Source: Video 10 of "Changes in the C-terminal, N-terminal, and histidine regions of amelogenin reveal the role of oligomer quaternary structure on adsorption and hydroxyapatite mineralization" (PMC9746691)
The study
The authors delete selected residues from the enamel protein amelogenin and test how this affects its adsorption onto single crystals of hydroxyapatite (HAP, the enamel mineral) and HAP mineralization. The system is cell-free, using recombinant protein made in E. coli.

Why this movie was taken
It is one of a series comparing wild-type rpM179 with its variants at low and high concentration. Here the variant is H3, lacking three central histidines (H67, H68, H69), at 125 µg/ml (ppm) in 25 mM Tris-HCl, pH 8.0, at ambient temperature. A single panel shows in situ atomic force microscopy of the (100) crystal face under solution. There is no fluorescent marker; colour presumably encodes surface height (brighter = higher, the usual AFM convention), but no height scale is given. The large bright object near the centre is not identified. Time zero is protein injection into the liquid cell; printed clock 2.13 to 126.72 min, 48 frames, on average about 2.65 min apart. Scale bar 200 nm.

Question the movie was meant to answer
How does the crystal surface change over about two hours of exposure to H3 protein, and how are any adsorbates arranged in coverage, size and height?

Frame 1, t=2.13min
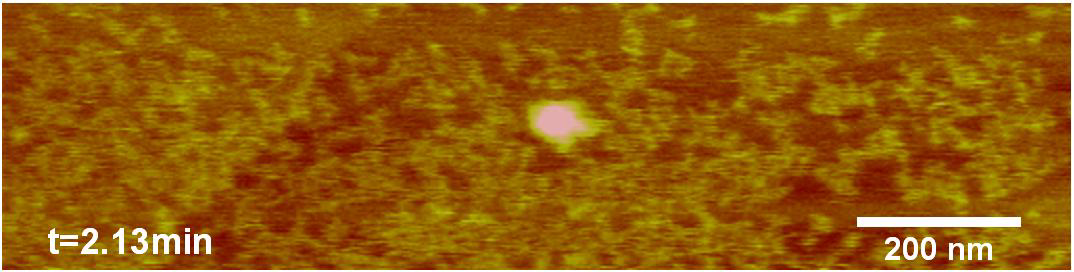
Amelogenin is the main protein of the matrix that ameloblasts secrete around growing enamel crystals. It assembles into oligomers and larger nanospheres, and in other work its charged C-terminus is important for binding hydroxyapatite, through which it is thought to influence crystal growth and organization. Here the system is reduced to H3 protein in buffer over one (100) face, with no cells, proteases or other matrix proteins. H3 lacks three histidines from the central, proline- and histidine-rich region. At pH 8.0 most histidines should be uncharged, so their loss probably affects local packing and hydrogen bonding more than net charge. The experiment asks whether H3 still binds, and whether it stays as small units, spreads into a layer or builds larger assemblies.

About two minutes after injection, the face already carries a patchy, interconnected film of low, raised material tens of nanometres across, with lower gaps that may be barer mineral. This suggests that H3 adsorbs quickly as small oligomers, although without a pre-injection image some relief could belong to the crystal. A smoother strip with scattered clumps along one edge may be less covered. The single tall particle, roughly 60–70 nm wide, could be a protein aggregate or mineral debris.

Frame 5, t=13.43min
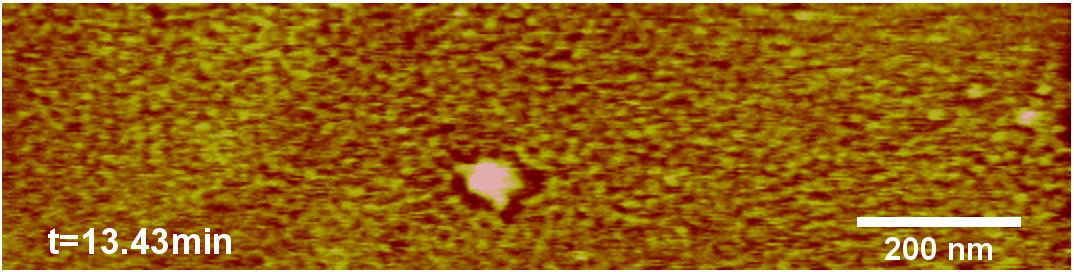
H3 protein appears to fill the bare patches within minutes, turning the open network into a nearly continuous layer. Most gaps have closed by 4.35 min, and the face is finely and evenly textured by about 7 min. Fast early coverage followed by little further spreading fits adsorption that slows as free mineral sites run out.

A straight boundary between a higher and a lower region lies beneath the film, so part of the early relief was probably a crystal step, with protein coating both terraces. The step keeps the same mean contrast through 13.43 min, although coarser film texture then makes it harder to see. Between 9.53 and 13.43 min the film's own relief doubles, from about one step height to about two, and the layer resolves into crowded grains roughly 10–20 nm across, consistent with small oligomers rather than large nanospheres. Because the step acts as a ruler and has not changed, a new height scale cannot explain this. H3 may be packing into distinct oligomers, or the tip may have become sharper or gentler.

The tall particle and a smaller one shift together, indicating drift rather than migration. A low rim, barely detectable around the tall particle before, deepens in the same interval; it may be a gap in the film or a scanning artefact.

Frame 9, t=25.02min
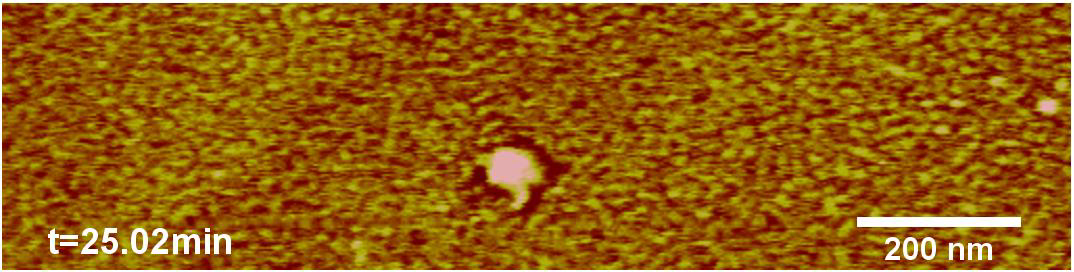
The H3 layer has reached a plateau: the face stays covered by crowded grains about 10–20 nm across, with no wide bare patches, second tier or field of large nanospheres. In other work, amelogenin nanospheres come apart into oligomers and monomers on charged surfaces, and the layers left on apatite are much thinner than the nanospheres in solution (PMC4109566), which suits this low, fine film. H3 oligomers have probably occupied most accessible mineral sites. Part of the grain pattern carries over from one scan to the next, so some oligomers stay put for minutes, but much of it also changes, so exchange or rearrangement within the film is possible. Uniform thickening would not show in relative height.

The tall particle keeps its size, but its short projection lengthens after 16.13 min and is a hooked tail about 30 nm long by 25.02 min. This could be protein joining the particle or loose material pulled out by the tip. The low rim persists in every scan and follows the particle as it drifts, so it is not a one-off glitch; it may be a local gap in the film or a repeated tip-tracking effect beside a tall object. Small particles near one edge vary between scans, without clear accumulation.

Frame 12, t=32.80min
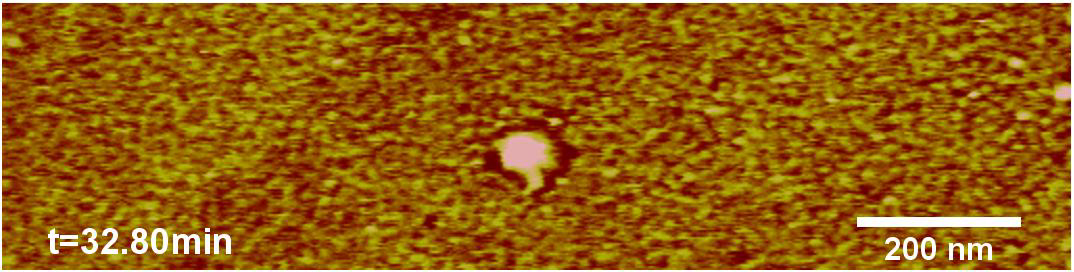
The H3 layer holds its plateau: the crowded 10–20 nm grains still cover the face, with no second tier, spreading gaps or nanospheres by 32.80 min. This steady state strengthens the idea that adsorption on the open mineral is essentially finished, although exchange within the film would still be hidden.

Some of the taller material is firmly held. A grain about 10 nm wide beside the tall particle is distinct from 27.85 min and keeps its position relative to it. Two small particles near the far edge recur at the same spacing from their larger neighbour, so much of the variation I described earlier was probably intermittent detection rather than turnover.

The tail has stopped lengthening at roughly 30 nm and survives repeated scanning, so it is probably well attached, not loose. The low rim encloses the particle on several sides and follows the tail, slightly favouring a real gap in the protein film, though a scanning or image-processing effect remains possible.

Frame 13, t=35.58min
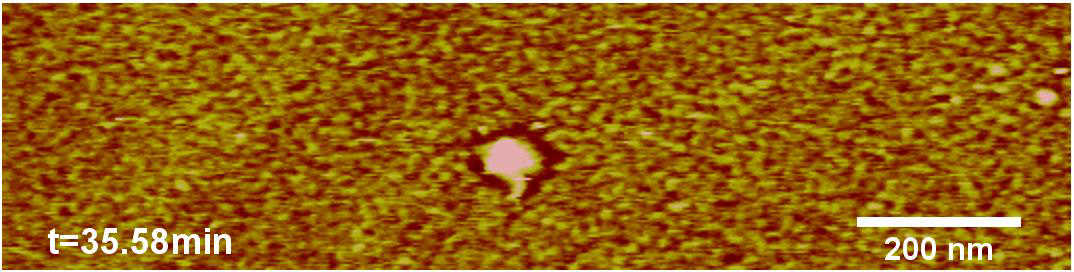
The H3 layer did not visibly change over these 2.8 minutes: crowded 10–20 nm grains still cover the face, with no spreading bare patches, second tier or nanospheres. The film therefore remains at its plateau, although exchange of individual oligomers would be hidden.

The taller material also stays bound. The small grain beside the tall particle and two of the faint particles near the far edge keep their spacing from their larger neighbours while everything drifts together. Another faint particle at that edge was probably just carried into view.

The tail keeps roughly its 30 nm length and hooked shape, with no sign of further protein joining it. A bright streak confined to a scan line or two crosses its base, probably a momentary tip snag or loss of tracking. The low rim still surrounds the particle without clearly widening, so it is not evidence that the surrounding film is desorbing, and its origin remains unresolved.

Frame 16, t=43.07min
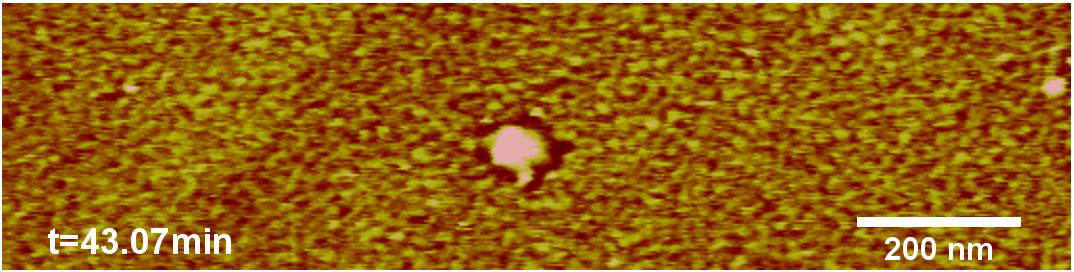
The H3 layer remains at its plateau through 43.07 min: crowded 10–20 nm grains still cover the face, without a second tier, nanospheres or spreading bare areas. Adsorption on the open crystal has probably stopped adding detectable material, although hidden exchange remains possible.

Some protein-sized grains at the border of the tall particle's rim seem firmly bound. The one noted earlier is faint at 38.00 min but returns in the same place, and another near the tail recurs at a similar spacing. Farther out, about 120 nm from the particle on the tail side, one grain rises above the film at 38.00 min, is clearly tall at 40.67 min and is still there, lower, at 43.07 min. It may be an oligomer settling on or into the full film, though grains this tall are still very few.

The rim also keeps its irregular outline and pointed extension away from the particle, which suits a stable gap in the film, but a fixed tip shape could repeat the same pattern. The tail stays about 25–30 nm long, while its end looks more compact and knob-like from 40.67 min. It may have folded or gained a little protein, but a variable tip contact could explain this.

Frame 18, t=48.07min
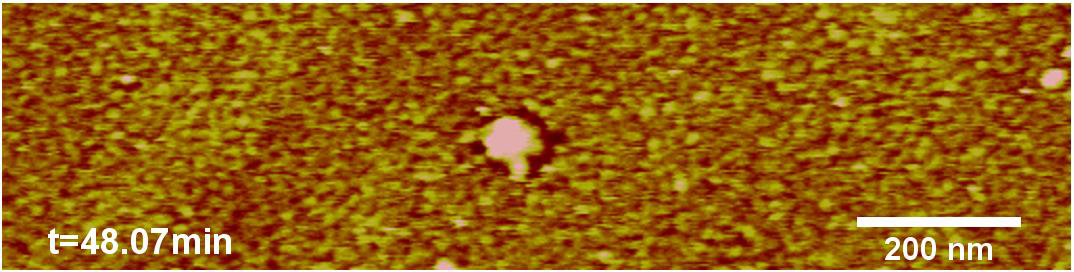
The H3 layer stays continuous through 48.07 min, with crowded 10–20 nm grains still covering the face and no spreading gaps or nanospheres, but slightly taller grains on it begin to multiply. About 15 stand clearly above the film in each of the last two scans, against 8–11 from 35 to 43 min in the same 0.26 µm² of face, and the one noted on the tail side stays in place. These could be oligomers beginning to settle on or squeeze into the full layer. Some grains also look rounder, so a cleaner tip contact may contribute.

The larger particles newly seen at two edges were most likely carried into view, since everything drifts in a direction that would expose them, so they are not evidence of fresh adsorption. Around the tall particle, one border grain opposite the tail is missing from the last two scans while its neighbour stays, hinting that bound protein can occasionally leave or be displaced by the tip. The tail remains about 30 nm long but straightens from 45.58 min, and its end now meets the surrounding film, so this appendage probably flexes rather than grows.

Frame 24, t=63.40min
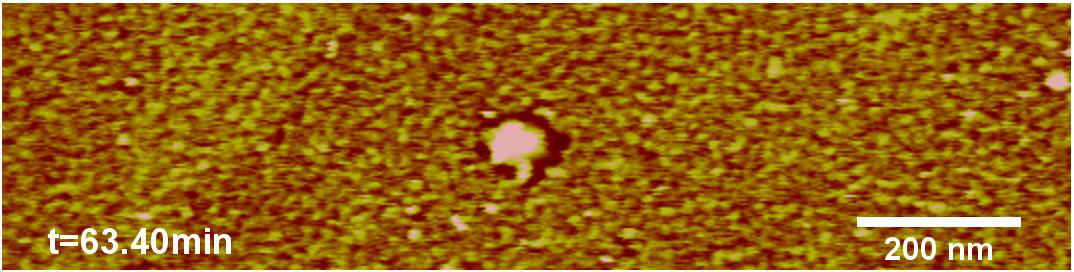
The H3 layer stays continuous and is gaining a sparse set of taller grains on its otherwise full surface. Seventeen to 25 now stand clearly above the film in most scans, in the same area that held about 15 near 46 min. On the tail side of the tall particle, a grain about 10–15 nm across stands out at 56.00 min, where little was visible before 53.50 min; the grain beside it, already present since about 40 min, is taller from 58.47 min; a third is clear by 60.90 min. All three keep their spacing from the particle through 63.40 min, so they are bound objects rather than noise. Because they emerge at different times while the film between them keeps the same relief, H3 oligomers probably settle one by one on the film or in its defects. A sharper tip would have lifted many grains together. They are too few to be a continuous second layer. The smeared patch at 60.90 min clears by the next scan, so it was not film loss.

A border grain opposite the tail is seen again, so its earlier absence is weaker evidence for desorption than I suggested. The tail stays near 30 nm, and its end hooks again at 63.40 min, consistent with flexing.

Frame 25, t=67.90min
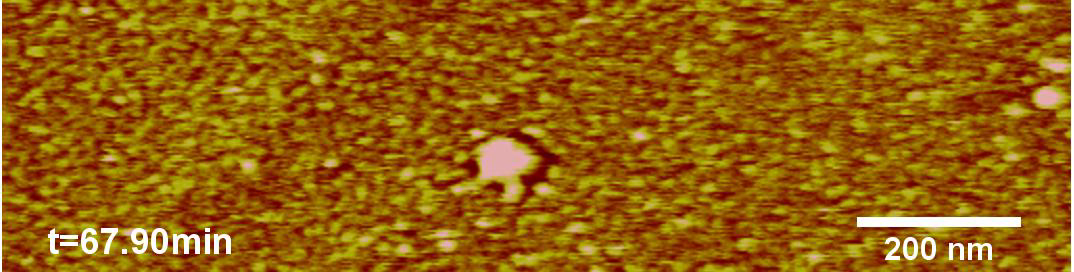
The H3 layer stays full, and the sparse taller grains on it prove durable and slightly more numerous, about 28 now against 17–25 over the previous four scans. The three seen on the tail side of the tall particle keep their spacing through 67.90 min, as do a few more distant ones, so these oligomers are firmly bound rather than briefly touching down. They remain scattered, with no continuous second layer.

Protein may also be filling in around the tall particle. Its low rim is narrower on the side opposite the tail, a grain about 10 nm wide now occupies part of the rim's edge near its pointed extension, and a ridge of film-like material reaches the particle's corner beyond the pocket beside the tail. If the rim is a true gap, oligomers are probably lodging in one of the last exposed patches. However, grains look rounder and taller across much of the face, so altered tip contact could produce the same effect, and later scans must show whether the narrowing lasts.

The hooked tail keeps its length. The extra particle at the far edge was mostly carried in by drift.

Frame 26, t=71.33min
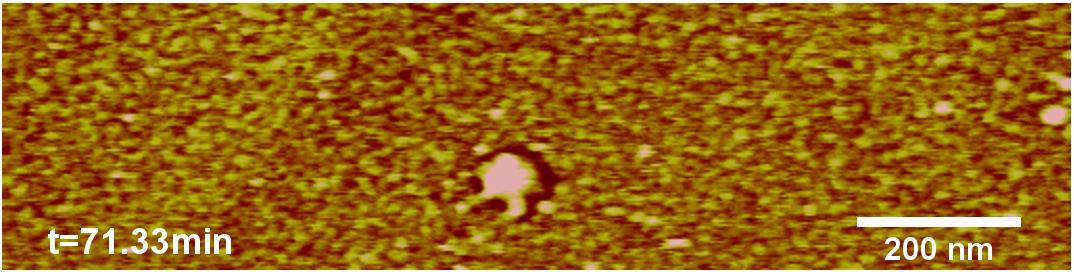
The H3 layer remains full, but the rim around the tall particle has opened again, so the infilling I suggested at 67.90 min did not last. The low band is again continuous on the side opposite the tail, about 10–20 nm wide, and a deeper pocket shows beside the tail. The border grains keep their spacing from one another, so the surrounding film has not retreated. Instead, the particle looks rounder and narrower, having lost a flank bulge of roughly 10 nm. Loose protein on that flank may have shifted or detached, but changed tip contact is at least as likely.

The bound border oligomers hold firm, as do several isolated taller grains elsewhere, while others are faint or undetected. One newly prominent grain near the far edge cannot be explained by drift, but a single scan does not establish adsorption. The hooked tail stays about 30 nm long, and no second layer or nanospheres form.

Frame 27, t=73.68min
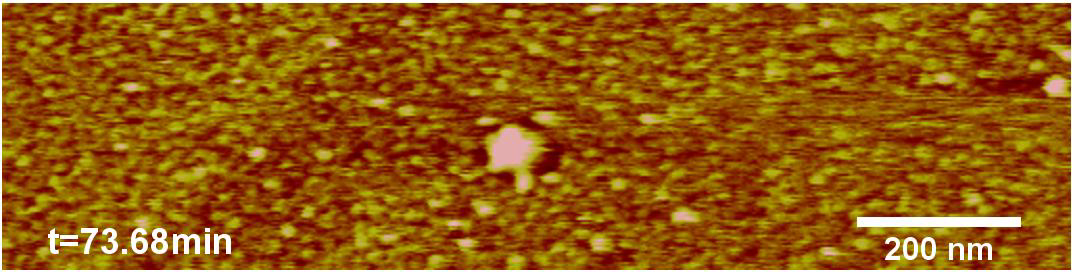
The H3 layer remains full, and scattered taller grains, about 10–15 nm across, stand out over much of the face. Some occupy positions where lower grains were already present, including two on the tail side of the tall particle, while others had no predecessor in the four preceding scans and may be H3 newly lodged on the film. Binding is not one-way. The third tail-side grain, about 165 nm from the particle and steady in place from 60.90 to 67.90 min, lies outside the view at 71.33 min and is gone at 73.68 min although its two neighbours remain, so an oligomer probably left or was displaced by the tip. No continuous second layer forms.

The grain newly prominent near the far edge at 71.33 min is detected again, which favours a bound object. Three border grains around the tall particle keep their places, while the one left of the tail is much fainter. The rim persists but looks narrower along part of its outline, where the particle's flank is ragged and slightly broader. This reversal weakens the idea that protein detached there. The tail keeps its roughly 30 nm length but straightens again, consistent with flexing.

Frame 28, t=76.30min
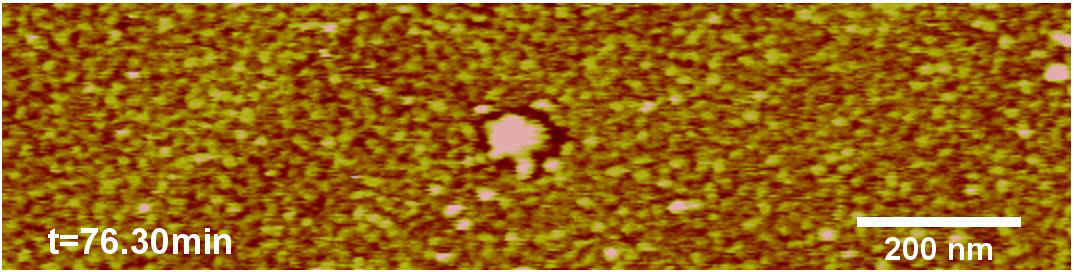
The H3 layer remains full and evenly granular at 76.30 min, and it carries more tall grains than in any earlier scan: about 45 in the area that held 23–30 over the three scans before. Four on the tail side of the tall particle keep nearly the same arrangement, and several more distant ones also recur, so these oligomers are probably lodged firmly on or in the film. Others, including two prominent grains well away from the particle on one side, no longer stand out, so arrivals are partly offset by losses or by variable detection. The crystal step beneath the film keeps its contrast, so the height scale has not changed; a crisper tip may add to this one scan, but on top of the rise since about 45 min it favours continued slow adsorption onto the film. Neither a continuous second layer nor nanospheres appear.

The rim around the particle is more continuous again, while its border grains stay in place and the one beside the tail is rounder and taller. Its width therefore alternates without lasting infilling or retreat of the protein film. The tail stays attached at much the same length, curving slightly.

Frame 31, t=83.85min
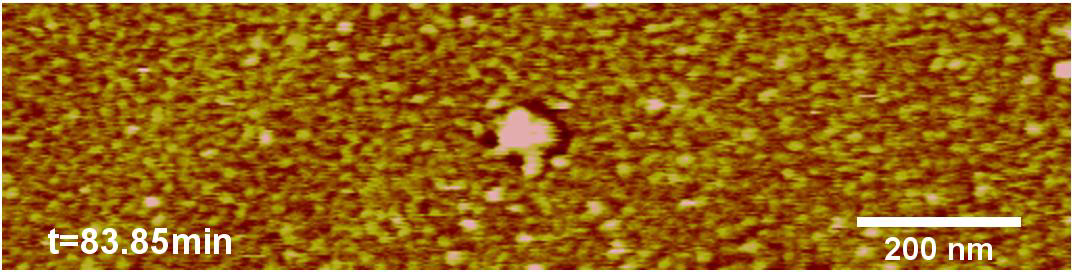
Around the tall particle, H3 protein may be closing part of the gap. On the flank opposite the tail and away from the rim's pointed extension, film-like grains have met or nearly met the particle since 78.80 min, where a low band ran at 76.30 min. What remains on that side is two pockets about 15–20 nm across, one of them beside the tail. The pattern holds for three scans, longer than the earlier single-scan narrowing, so my statement that infilling does not last needs softening. The particle also becomes more pointed from the same scan, so a change in the tip or in loosely held protein on its flank could explain both.

Elsewhere the layer stays full, with 35–39 tall grains in the tracked area, well above the 17–25 seen around 60 min. The tail-side grains keep their spacing, though one is faint at 83.85 min. A grain about 120 nm from the particle is prominent at 81.32 and 83.85 min, and another about 40 nm beyond the tail's tip rises over the same two scans, perhaps oligomers lodging there. The tail stays roughly 30 nm long, and no continuous second layer forms.

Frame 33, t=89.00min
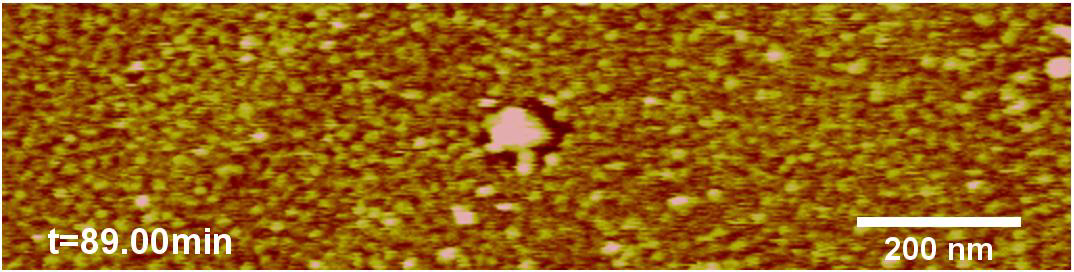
H3 protein continues to add tall grains to the otherwise full layer, with 37–46 in the tracked area. About 40 nm beyond the tail's tip, the grain that was rising at 83.85 min is fully prominent at 86.37 min and holds its place at 89.00 min, so an oligomer has probably lodged there. A tall grain roughly 130 nm from the particle on the tail side grows from about 20 by 13 nm at 83.85 min to about 25 nm in both directions by 86.37 min, and stays that large and more angular at 89.00 min. Two nearby bound grains barely change, so a blunter tip across the whole face is unlikely. The growth points toward a fainter neighbour, so a newly bound oligomer or the merging of two grains could explain it. Losses occur too: the grain about 120 nm from the particle that stood out from 81.32 to 86.37 min is gone at 89.00 min. These remain scattered clusters, not a continuous second layer.

Around the particle, the pocket beside the tail widens from about 20 to 35 nm while the one on the opposite flank narrows to nearly 13 nm, so I was too ready to see general closure. Protein may be rearranging there, or tip contact may be changing. The tail stays close to 30 nm with a knobbed end.

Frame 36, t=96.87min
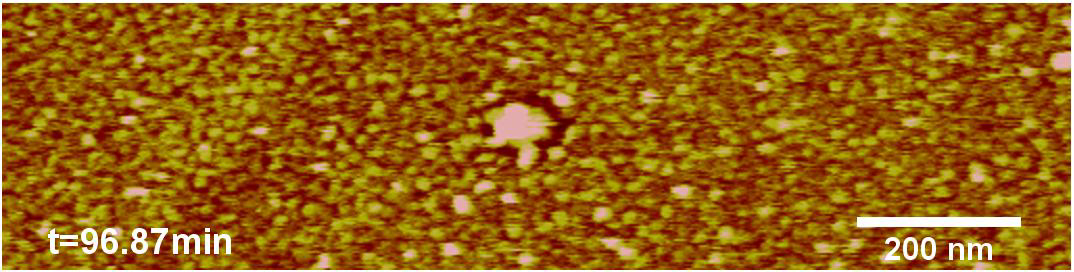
The H3 layer stays full and its tall grains keep multiplying: about 36–41 in the tracked area at 91.68 and 94.15 min and 53 at 96.87 min, the most so far. They still cover only about 2% of the face, so H3 is probably arriving as single small assemblies rather than spreading as a second layer. The local cluster I described at 89.00 min does not grow further. It resolves at 91.68 min into a main grain and a fainter neighbour, and by 96.87 min the main grain is a compact body about 20 by 24 nm. Two oligomers that only appeared merged, or loosely held protein that left, would explain this spot better than steady growth. The two bound grains beside it keep their spacing.

Next to the tail, the pocket shrinks from about 20 nm deep to nearly 10 nm, and film-like grains occupy its outer edge in the last two scans. H3 is probably settling or shifting there, although this rim has reversed before. Opposite the tail, the low band becomes more continuous, so the film is not generally closing in. A border grain on that side alternates between flat and prominent, probably from tip contact or weak attachment. The tail varies between knobbed and straight at about 30 nm.

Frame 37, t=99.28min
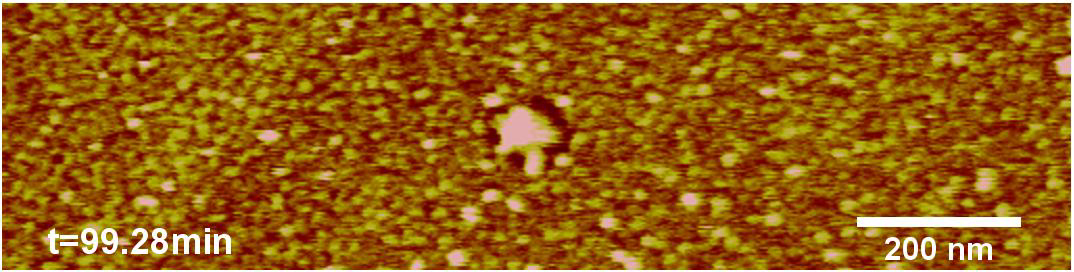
The H3 layer stays full, and its most firmly bound oligomers hold their places. The three taller grains on the tail side of the tall particle and the border grain beside the tail keep their spacing to within about 2-3 nm, so bound protein shows no sign of sliding across the mineral. The largest of the three now looks split in two, but the cut runs along the scan direction and the overall size is unchanged, so a brief tip skip is likelier than separating oligomers.

Beside the tail, the low band contracts from about 60 nm long to a rounder pocket roughly 20 nm across, which reaches farther from the particle next to the tail. Its outer stretch looks filled, but this does not support my idea of protein steadily settling there; local rearrangement or altered tip contact fits better. The particle is also more triangular, again alongside rim changes. The tail remains straight and attached, and no second layer or nanospheres appear.

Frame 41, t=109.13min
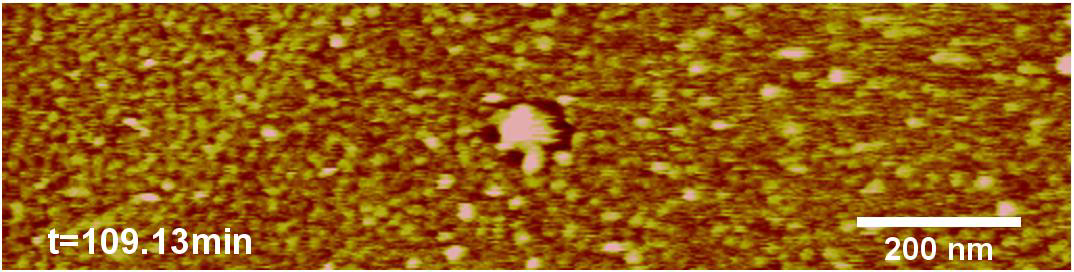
The H3 layer stays full, and tall grains are still being added: 50–63 stand above the film in the tracked area over these scans, against 36–53 from 91.68 to 96.87 min. About 120 nm from the tall particle on the tail side, a grain appears at 101.72 min where the four earlier scans show none and stays through 109.13 min, so an oligomer has probably lodged there, in the same spot that lost one before 89.00 min. That repeat suggests a preferred site or defect in the film, though poor detection in between is possible. Another grain, about 75 nm beyond the tail's tip, becomes clearer from 104.13 min. Meanwhile a taller grain about 150 nm from the particle, prominent through 101.72 min, dims and looks lower and smeared by 109.13 min. Opposite trends in neighbouring grains are hard to explain by one overall tip change, so gains and losses probably coexist, with gains ahead.

The border grain beside the tail and the pair beyond it keep their arrangement, so these oligomers are still firmly bound. The largest tail-side grain, which I described as split at 99.28 min, is whole afterwards, supporting a tip skip; the tail shows a similar break only at 101.72 min. The rim narrows on one flank in that scan, then reopens for three scans, again without lasting infilling. No continuous second layer forms.

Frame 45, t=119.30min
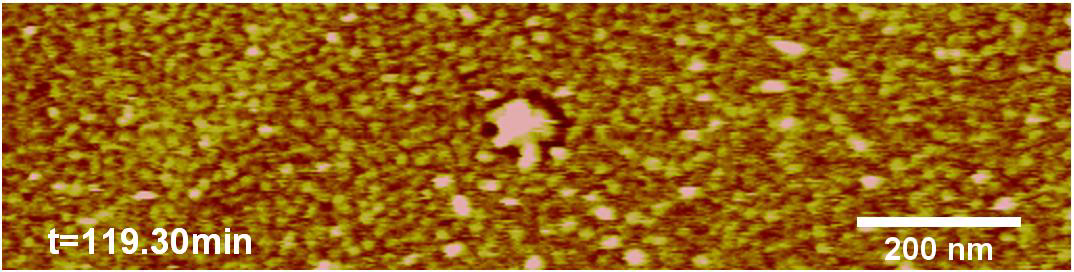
The H3 layer holds its full, granular state through 119.30 min while tall grains accumulate a little further: 52–65 stand above the film in the tracked area, and together they cover nearly 3% of it, against about 2% at 97–109 min. There is no continuous second layer. Many of them, including the one beside the tail and one about 40 nm beyond its tip, recur at the same spacing, so these oligomers remain bound.

The grain about 150 nm from the particle that had dimmed by 109.13 min stands tall again in the same place at 116.77 and 119.30 min, so it probably stayed bound and was poorly resolved. Some larger grains well to one side also stand out at 109.13, 114.30 and 119.30 min but flatten or fade in the scans between. Protein leaving and returning to the same spots on that schedule is unlikely. Alternating scan direction or tip contact fits better, so a single dim scan is weak evidence for desorption.

The rim has stayed open along one flank, with a pocket about 20 nm across opposite, so neighbouring film is not closing in. On the particle itself, a pointed lobe near the tail is fuller from 111.85 min onward, probably local protein rearrangement or changed tip contact. The tail stays attached without lengthening.

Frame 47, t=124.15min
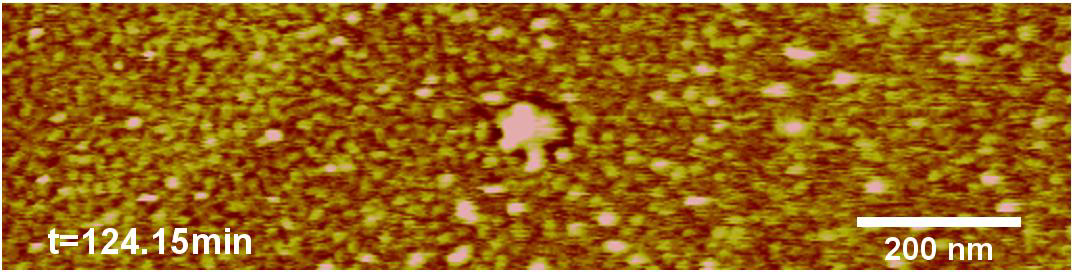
The H3 layer remains full and granular through 124.15 min, and the number of tall grains on it has levelled: 54–66 in the tracked area, much as since 112 min. Slow addition is probably now nearly balanced by losses, although ten minutes is short to judge. No continuous second layer or nanosphere field forms. The most durable oligomers hold their places: the grain beside the tail, the elongated one farther out and several well to one side of the tall particle keep their spacing as everything drifts together. Several of that distant group stand out in all three scans, so the strict alternation I described at 119.30 min does not continue, although variable tip contact still explains fluctuating prominence.

A grain about 120 nm from the particle, on the side opposite the tail, becomes prominent at 121.72 min and recurs at 124.15 min, where the four earlier scans show only ordinary film. H3 may have lodged there, but two scans cannot exclude a low grain already present.

The particle's flank on the tail's far side from the pocket looks lower and streaked at 124.15 min, probably unstable tip tracking or loosely held material. The rim and tail otherwise persist.

